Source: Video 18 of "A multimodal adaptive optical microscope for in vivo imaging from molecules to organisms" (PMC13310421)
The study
The authors built one microscope that switches between many imaging modes, each with adaptive optics (AO), which measures and corrects the optical distortion caused by the sample. They test it on cultured cells, whole animals and tissue.

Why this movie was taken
It tests AO in two-photon functional imaging of a live, head-fixed mouse through a glass cranial window. A sparse subset of cortical neurons expresses the calcium sensor GCaMP7s (brighter when calcium rises), delivered by virus. The plane is about 40 µm deep, the field about 200 × 200 µm, recorded at 16 frames per second for 125 s. Left panel: no AO. Right panel: same field with AO. The two were acquired one after the other, so activity at a given clock time is not the same event in both. Colour appears to code how recently signal occurred (key: -5 s blue to 0 s red). The printed clock runs from 0.19 to 119.62 s in the frames supplied. The scale bar is probably 20 µm (from the matching figure).

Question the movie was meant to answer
What calcium activity can be seen in dendrites and their spines, and does the recording differ with and without AO?

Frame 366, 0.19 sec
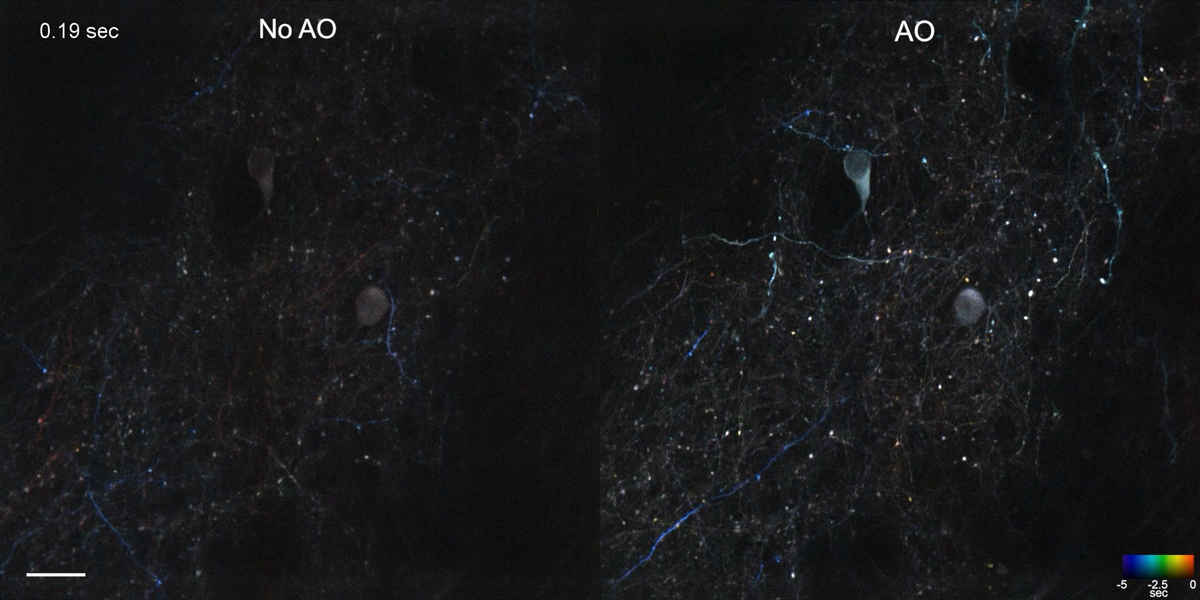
This is the top of the mouse cortex, probably layer 1 about 40 µm down, where dendrites from deeper neurons mix with local cells and incoming axons. A few neurons make GCaMP7s, which brightens when it binds calcium. From other work, calcium enters a single spine mainly through NMDA receptors when its synapse is active, whereas back-propagating or dendritic spikes open voltage-gated channels and load whole branches; axonal boutons also fill with each spike. The extent of a signal therefore hints at its origin, and the movie asks whether AO lets us resolve these small compartments.

The network is already active. Several long processes carry signal dated a few seconds back along much of their visible length, including a long oblique one in the AO recording, which suggests branch-wide calcium entry that has since faded. Scattered puncta, spines or boutons, show isolated signals, some recent; the neutral-toned ones probably stayed bright throughout the window. The round soma looks steady, while the pear-shaped soma in the AO recording is weighted toward about three seconds ago, perhaps a modest earlier rise. Puncta and fine neurites stand out better with AO, as expected from a tighter focus; because the recordings were sequential, this does not mean the neurons were more active.

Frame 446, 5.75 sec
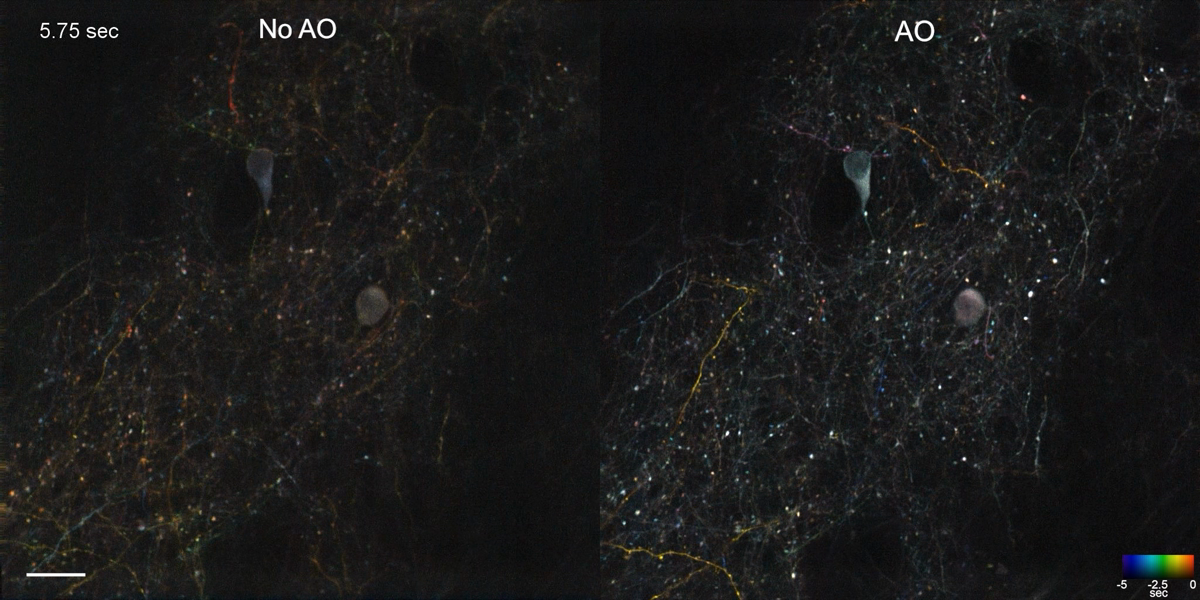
Calcium is entering at three scales: whole branches, a cell with its dendrite, and much of the neuropil at once. Without AO, the long oblique neurite becomes recent along its visible length by about 1 s, then simply ages through the time code. It lies where the oblique branch was in the AO recording, so probably the same neurite was active in both. Such extended entry fits a back-propagating or dendritic spike, or axonal firing, better than a single synapse.

With AO, the pear-shaped soma and its attached process acquire recent signal together near 2–3 s, probably reflecting spiking that invades the dendrite; the round soma stays near neutral. Puncta across the field then become recent at about 3–4 s with AO and 4–5 s without. A shared arousal or movement signal could cause this, but slight tissue motion could mimic it. By 4.94 s, several separate AO branches also light up, the one beside the pear-shaped cell slightly later, so these are distinct events against the broader activity.

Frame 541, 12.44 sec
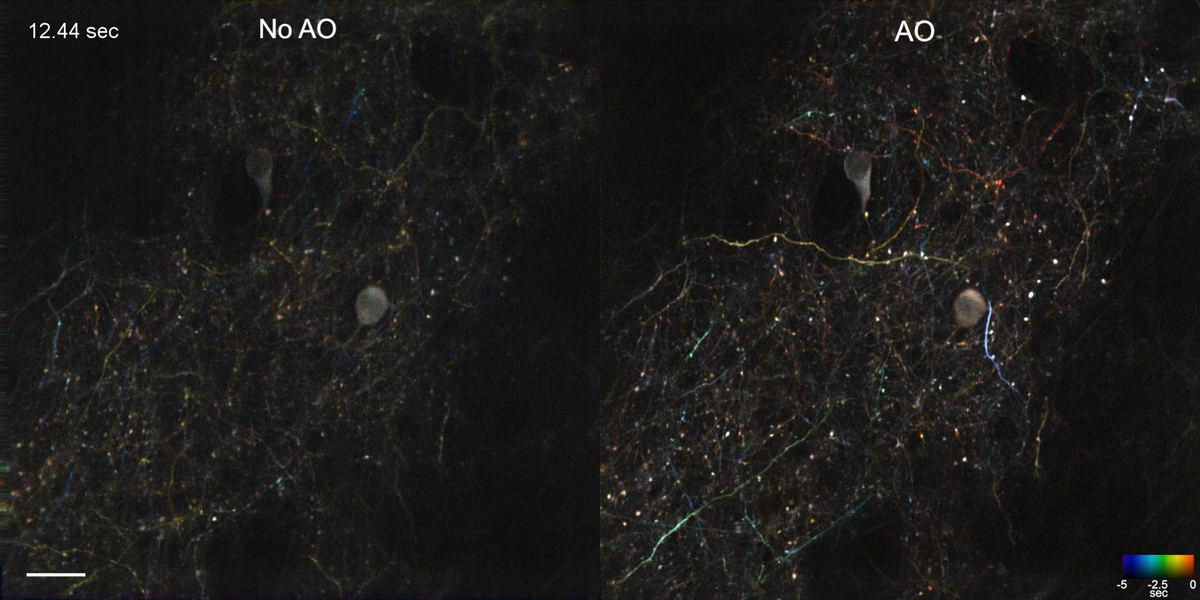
Individual neurites now take in calcium in repeated doses. With AO, the branch beside the round soma loads along its length by 6.88 s, reloads near 9 s and again, more weakly, near 12 s. New signal overlaps old, so the branch turns pale before it reads mostly as old at 12.44 s. Three entries about 3 s apart fit repeated spikes better than one plateau, with GCaMP7s's slow decay bridging the gaps. The soma shows no matching rise, so the branch may belong to another cell. A distant beaded process at the field's edge repeats all three entries at the same times, so it may be another branch of that cell or share its drive.

By 10.19 s, a long neurite below the pear-shaped cell and an oblique one nearly coincide; a branch that appears to meet the former lights about a second later, suggesting separate neurites or local activation.

The process touching the pear-shaped soma reactivates around 6–7 s and again by 12.44 s without a clear somatic rise, weakening my earlier link between them. Without AO, the round soma rises clearly near 10 s and a second diffuse rise follows near 11 s, so this cell probably joined shared activity, though motion could add to it.

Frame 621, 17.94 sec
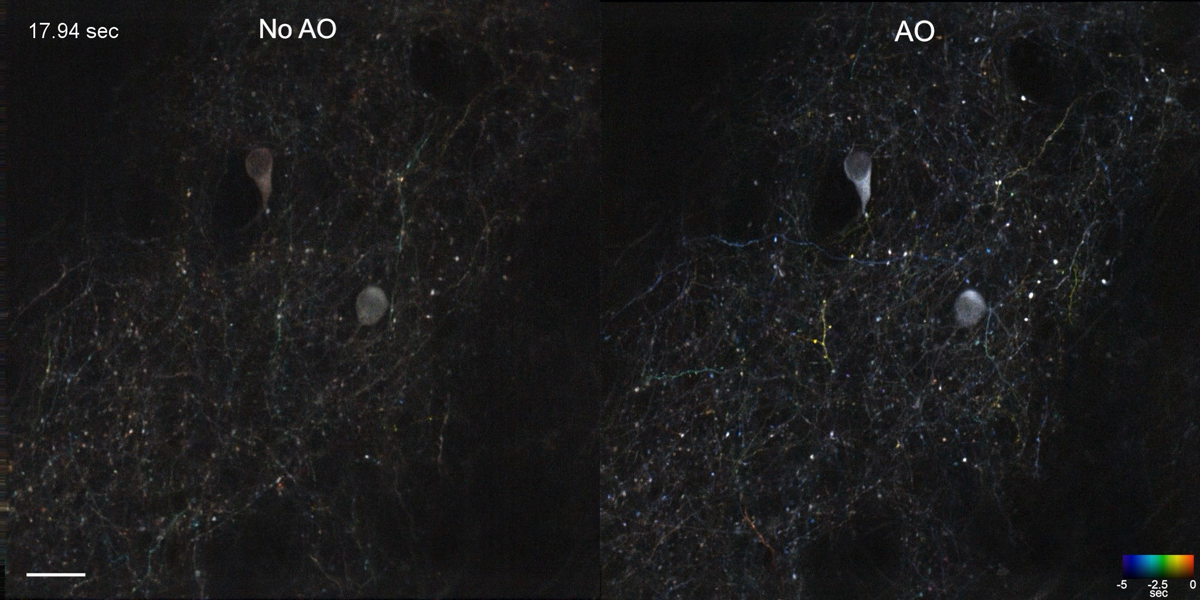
Calcium rises in both cell bodies together. With AO, the pear-shaped soma and its tapering base gain recent signal by 14.38 s, as does the round soma, both peaking near 13.8 s; both then age through the time code and turn pale as calcium stays up or decays slowly. Shared input driving spikes in both cells is likely, though a small axial shift could add to such a matched change.

The dendrites keep their own timing. The bright branch beside the round soma only loses signal while that soma rises, which favours another cell as its owner. The long neurite below the pear-shaped cell pales by 13.25 s, then fades, so its calcium entry lasted longer than the brief event in the branch meeting it. Fine processes at the pear cell's base become clearly recent only by 17.12 s, suggesting later, separate input. A roughly 20 µm segment with side puncta, perhaps spines, also lights by then, near 16 s.

Without AO, an oblique branch activates near 16 s. The round soma stays raised from about 14 to 18 s and the pear-shaped soma peaks near 17 s, so this recording too contains a shared somatic rise, with different timing in the two cells.

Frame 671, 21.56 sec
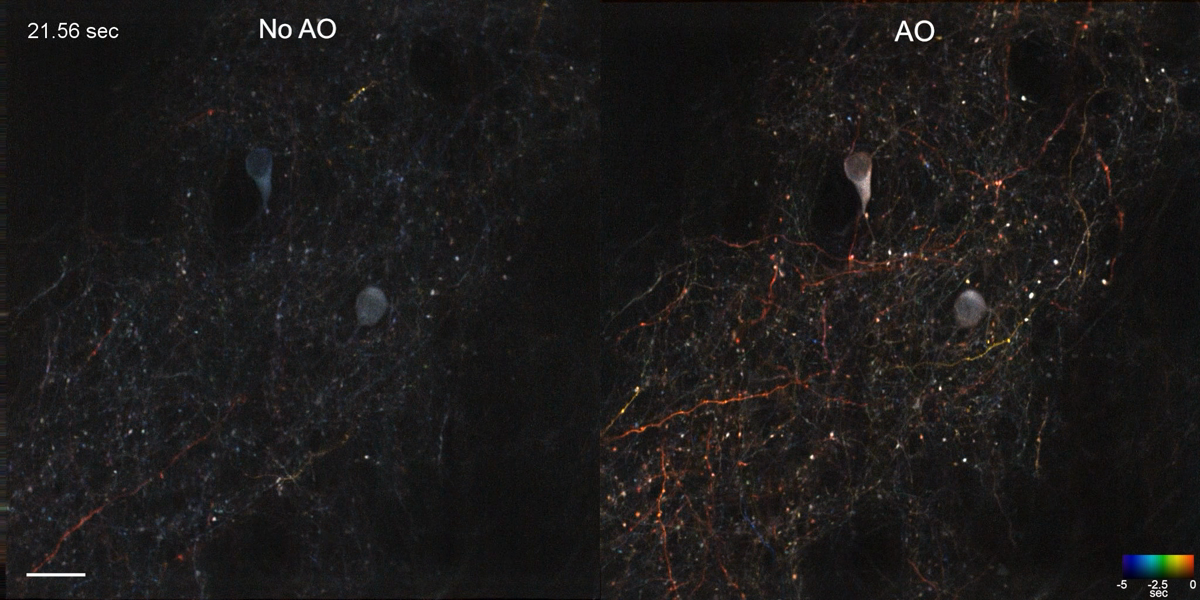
A coordinated burst of calcium entry now sweeps through many neurites in the AO recording after about two quiet seconds. The branch below the round soma and a short segment at the field's edge activate first, by 20.19 s; by 21.00 s a neurite roughly 70 µm long, several beaded processes and the fine processes below the pear-shaped cell have joined. Near-simultaneous entry along such lengths fits spikes invading many branches. These could be tuft branches of the same deep neurons, or separate cells sharing an arousal, movement or sensory input. The selective lighting of thin processes makes motion a weaker explanation, and the tissue shows no sudden sideways shift.

The pear-shaped soma rises by more than half near 20.8 s, in step with the fine processes at its base, so this neuron probably takes part. The round soma changes little, so much of the burst probably belongs to other cells.

The segment with side puncta had aged as a unit, shaft and puncta together, so its earlier event was brief and branch-wide; its shaft then rejoins the burst near 21 s.

Without AO, the pear-shaped soma's earlier rise simply ages, while a few branches activate separately.

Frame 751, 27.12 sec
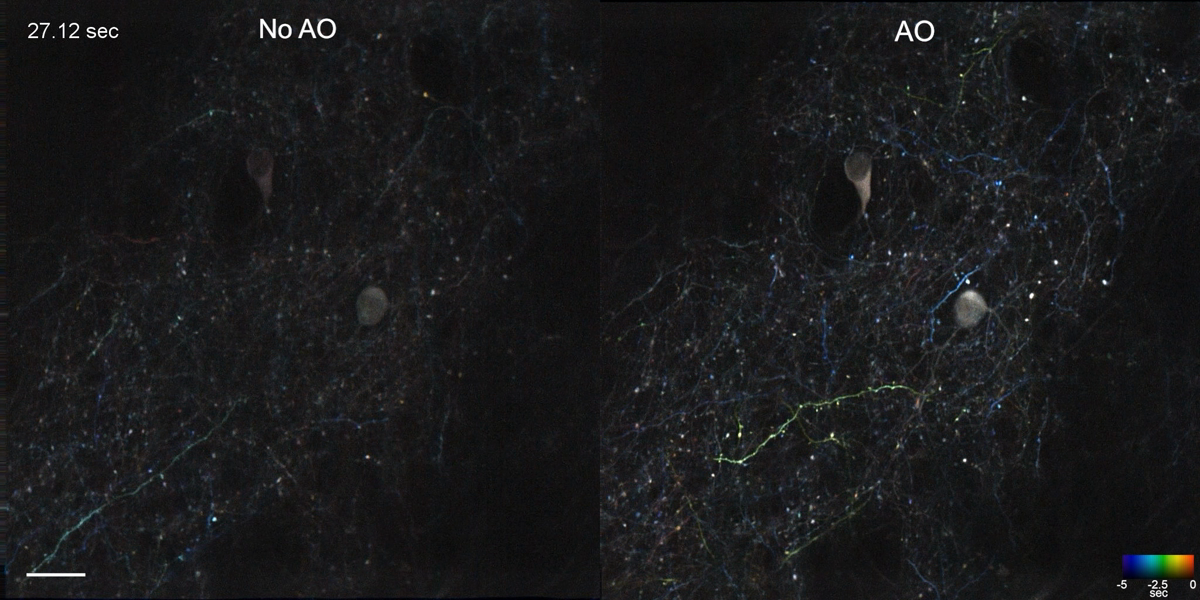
The coordinated burst was a single brief event. With AO, its neurites age together through the time code and fade by about 26 s, leaving activity in individual branches. The pear-shaped soma ages alongside the fine processes at its base, which supports its part in the burst, and by 27 s it begins a separate new rise.

A branch passing the round soma loads by 24.38 s, and a different neurite, roughly 75 µm long, by 25.19 s. Neither stood out in the burst, which favours local dendritic spikes or separate cells over one shared drive. Side puncta on the longer neurite, probably spines, share its timing, fitting calcium entry across the whole branch rather than at single synapses. The round soma gains signal from about 23 s and stays elevated, perhaps through repeated spiking, though a small focal shift could contribute.

Without AO, the long oblique neurite and a curved one near the pear-shaped cell mix old and new signal at 25.19 s, indicating both fired again, about 3–4 s after their earlier events.

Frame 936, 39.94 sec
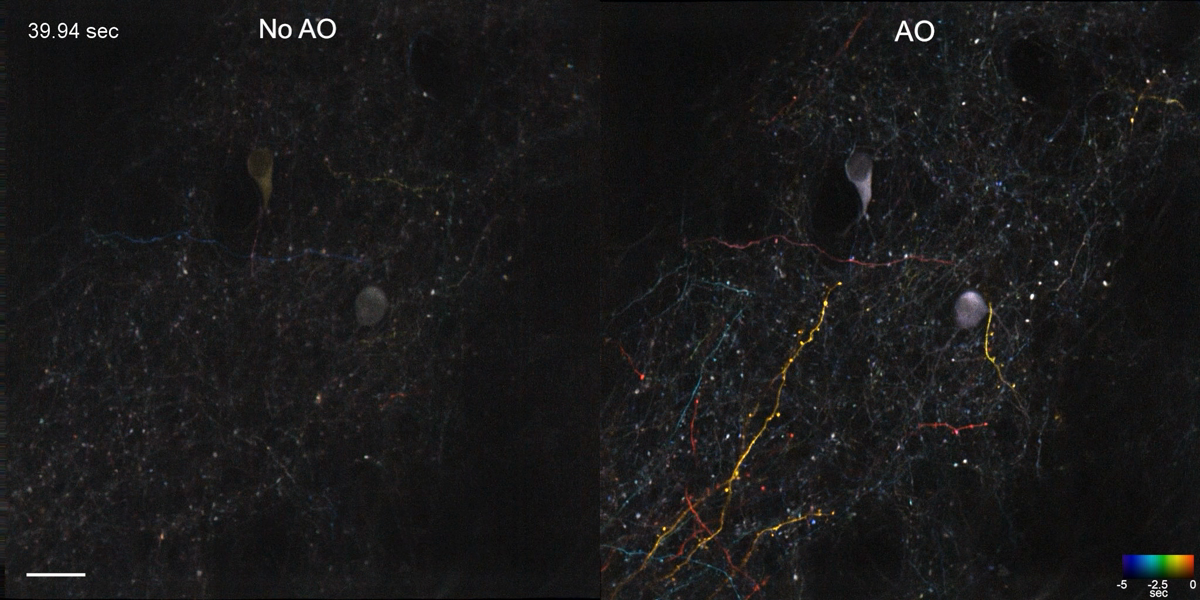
Two modes of activity alternate in the AO recording: network-wide calcium entry, then strong events confined to single neurites. As the roughly 75 µm neurite ages, a longer process running close alongside it becomes recent by 27.7 s and fires again near 30 s, so these are probably separate neurites. The pear-shaped soma rises with the first of these events, then ages. A branch below the round soma leads by 31.31 s, and by 33.25 s puncta and thin processes across the field join. The whole population ages together by 37.69 s. This second burst, about 12 s after the first, fits intermittent shared drive such as arousal; the tissue does not jump sideways with it.

By 39.94 s, a neurite over 100 µm long carries a nearly uniform time stamp, about 1–2 s old, including its side puncta; spikes filling shaft and probable spines or boutons would explain this. The branch beside the round soma shares that timing, near 38.3 s, and so does the beaded edge process it fired with before. The round soma has only a smaller rise, about a second later, so its spikes cannot have started the branch's event; the branch is probably a passing dendrite or a local entry.

Without AO, the long process below the pear-shaped cell reloads repeatedly between about 27 and 35 s, and the pear-shaped soma rises near 38 s.

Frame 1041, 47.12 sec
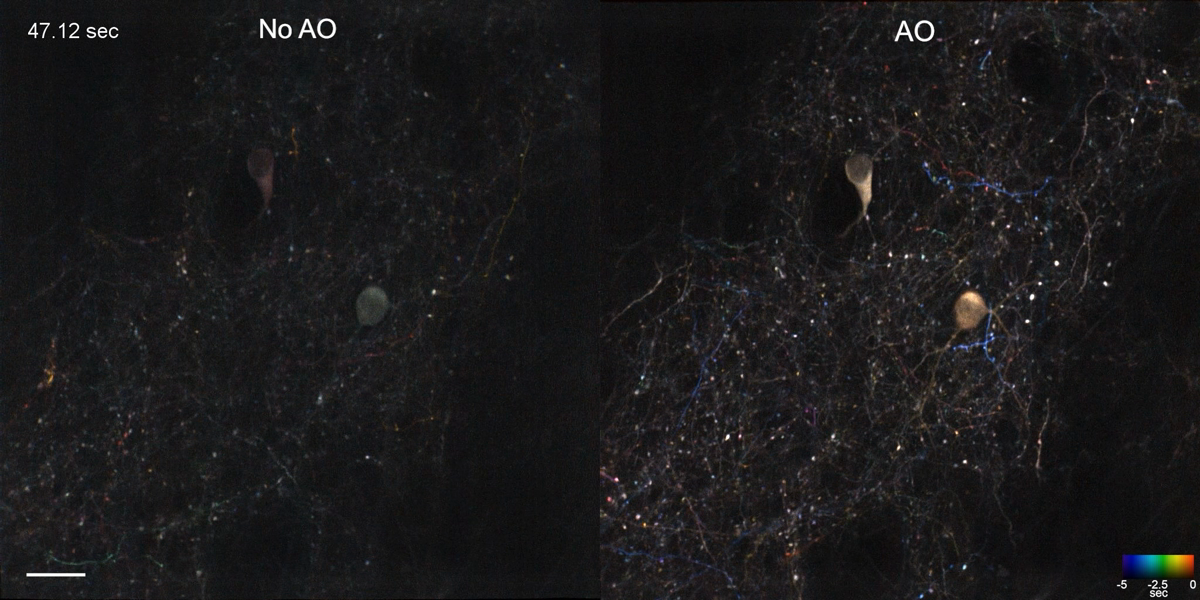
The round neuron now fires with its own dendrites, which separates it from the bright branch alongside. With AO, its soma gains recent signal by 46.00 s, and by 47.12 s several thin processes radiating from it carry the same time stamp, fitting somatic spikes spreading into its dendrites. The bright branch had reloaded near 42 s, about 3–4 s after its previous event, again together with the beaded edge process and without a matching somatic rise, and keeps its old time stamp as the soma activates. It therefore more likely belongs to another cell, perhaps the one that owns the edge process. The pear-shaped soma rises too, suggesting shared drive, with a small focal shift possible.

A third coordinated burst came near 43 s, about 10 s after the second. A short segment with side puncta crossing the bright branch joined it, so these neighbours are separately driven. Puncta along the long neurite below the pear-shaped cell show newer signal while its shaft ages, suggesting local synaptic entry or boutons of crossing axons.

Without AO, dendritic activity remains sparse, but the pear-shaped soma rises sharply near 46–47 s.

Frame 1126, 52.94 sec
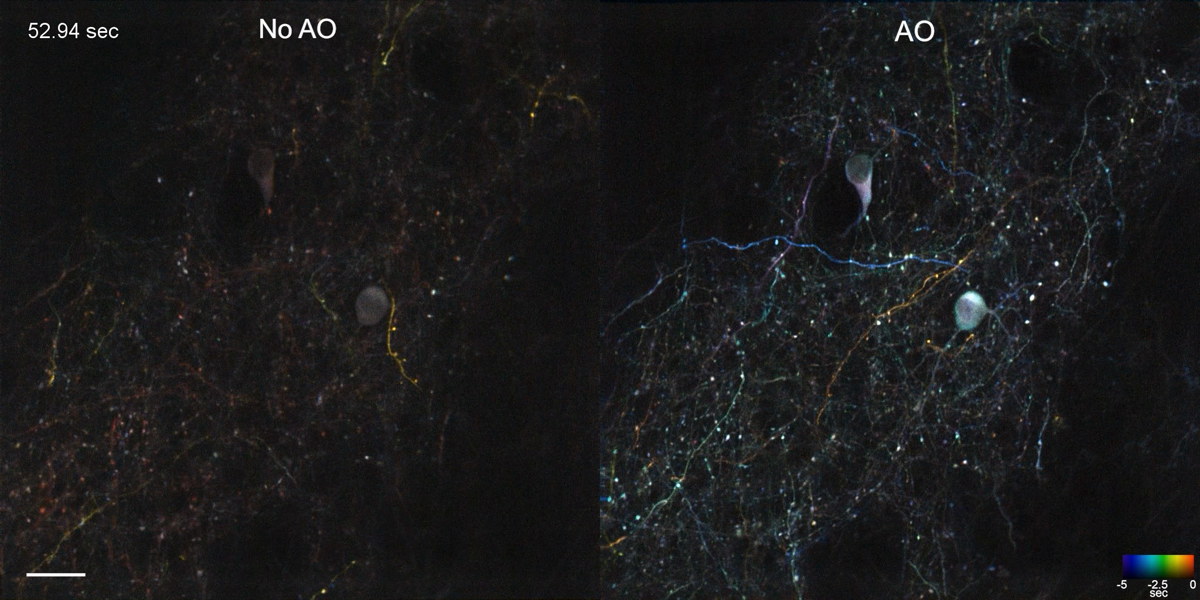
After the third burst fades, one long neurite leads into a fourth network-wide event. With AO, a roughly 95 µm neurite below the pear-shaped cell begins loading by 49.06 s, is strongly recent along its whole length by 49.6 s, then ages through distinct time stamps by 52.94 s, so its calcium entry was brief and fits a spike rather than a plateau. The upper part of an oblique neurite crossing it starts at about the same time, but its lower part lags by about a second, suggesting compartmental activation or overlapping processes.

Puncta, a long beaded neurite and both somata follow within about half a second, and the field-wide rise peaks near 50 s, about 7 s after the last burst. The long neurite therefore belongs to the front of this burst rather than standing apart from it. Another oblique neurite fires by 52.12 s as the burst ages.

The bright branch beside the round soma stays quiet through this somatic rise. Without AO, a branch in its place activates near 51 s while the soma barely changes, and a beaded edge process lights with it, as in the AO recording. This strengthens the case that both are branches of one cell other than the round neuron.

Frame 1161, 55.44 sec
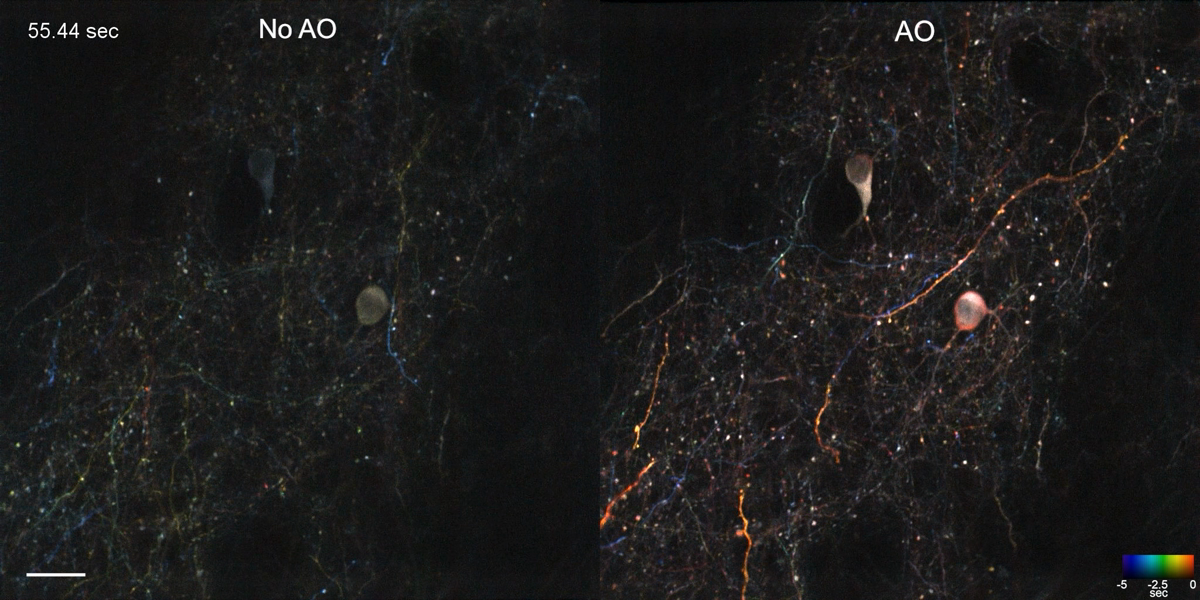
A set of separate dendrites now spikes almost in unison, just ahead of the round neuron. With AO, a long oblique neurite passing this cell and at least four segments farther off are all recent by 54.38 s, then age together by 55.44 s. Such matched onset and decay suggests tuft branches of one deep neuron dipping in and out of the plane, though separate cells with shared input could look the same. One of the four, a thick neurite at the field's margin, peaks about half a second after the others, so it may be a different cell.

The round soma follows by 54.94 s, along with its attached dendrites and puncta across the field, and the pear-shaped soma rises too, about 5 s after the last broad rise. The round soma's recent signal surrounds a neutral centre, fitting cytoplasmic calcium entry with little indicator in the nucleus; in other work GCaMPs are largely excluded from nuclei (PMC10060165). An all-round rim makes sideways motion a weaker explanation.

A thin oblique neurite beside the new one keeps its older time stamp, shared with beaded processes under the soma, probably an axon from another cell.

Without AO, a field-wide rise peaks near 53 s and the round soma joins it by about 54 s; both then age.

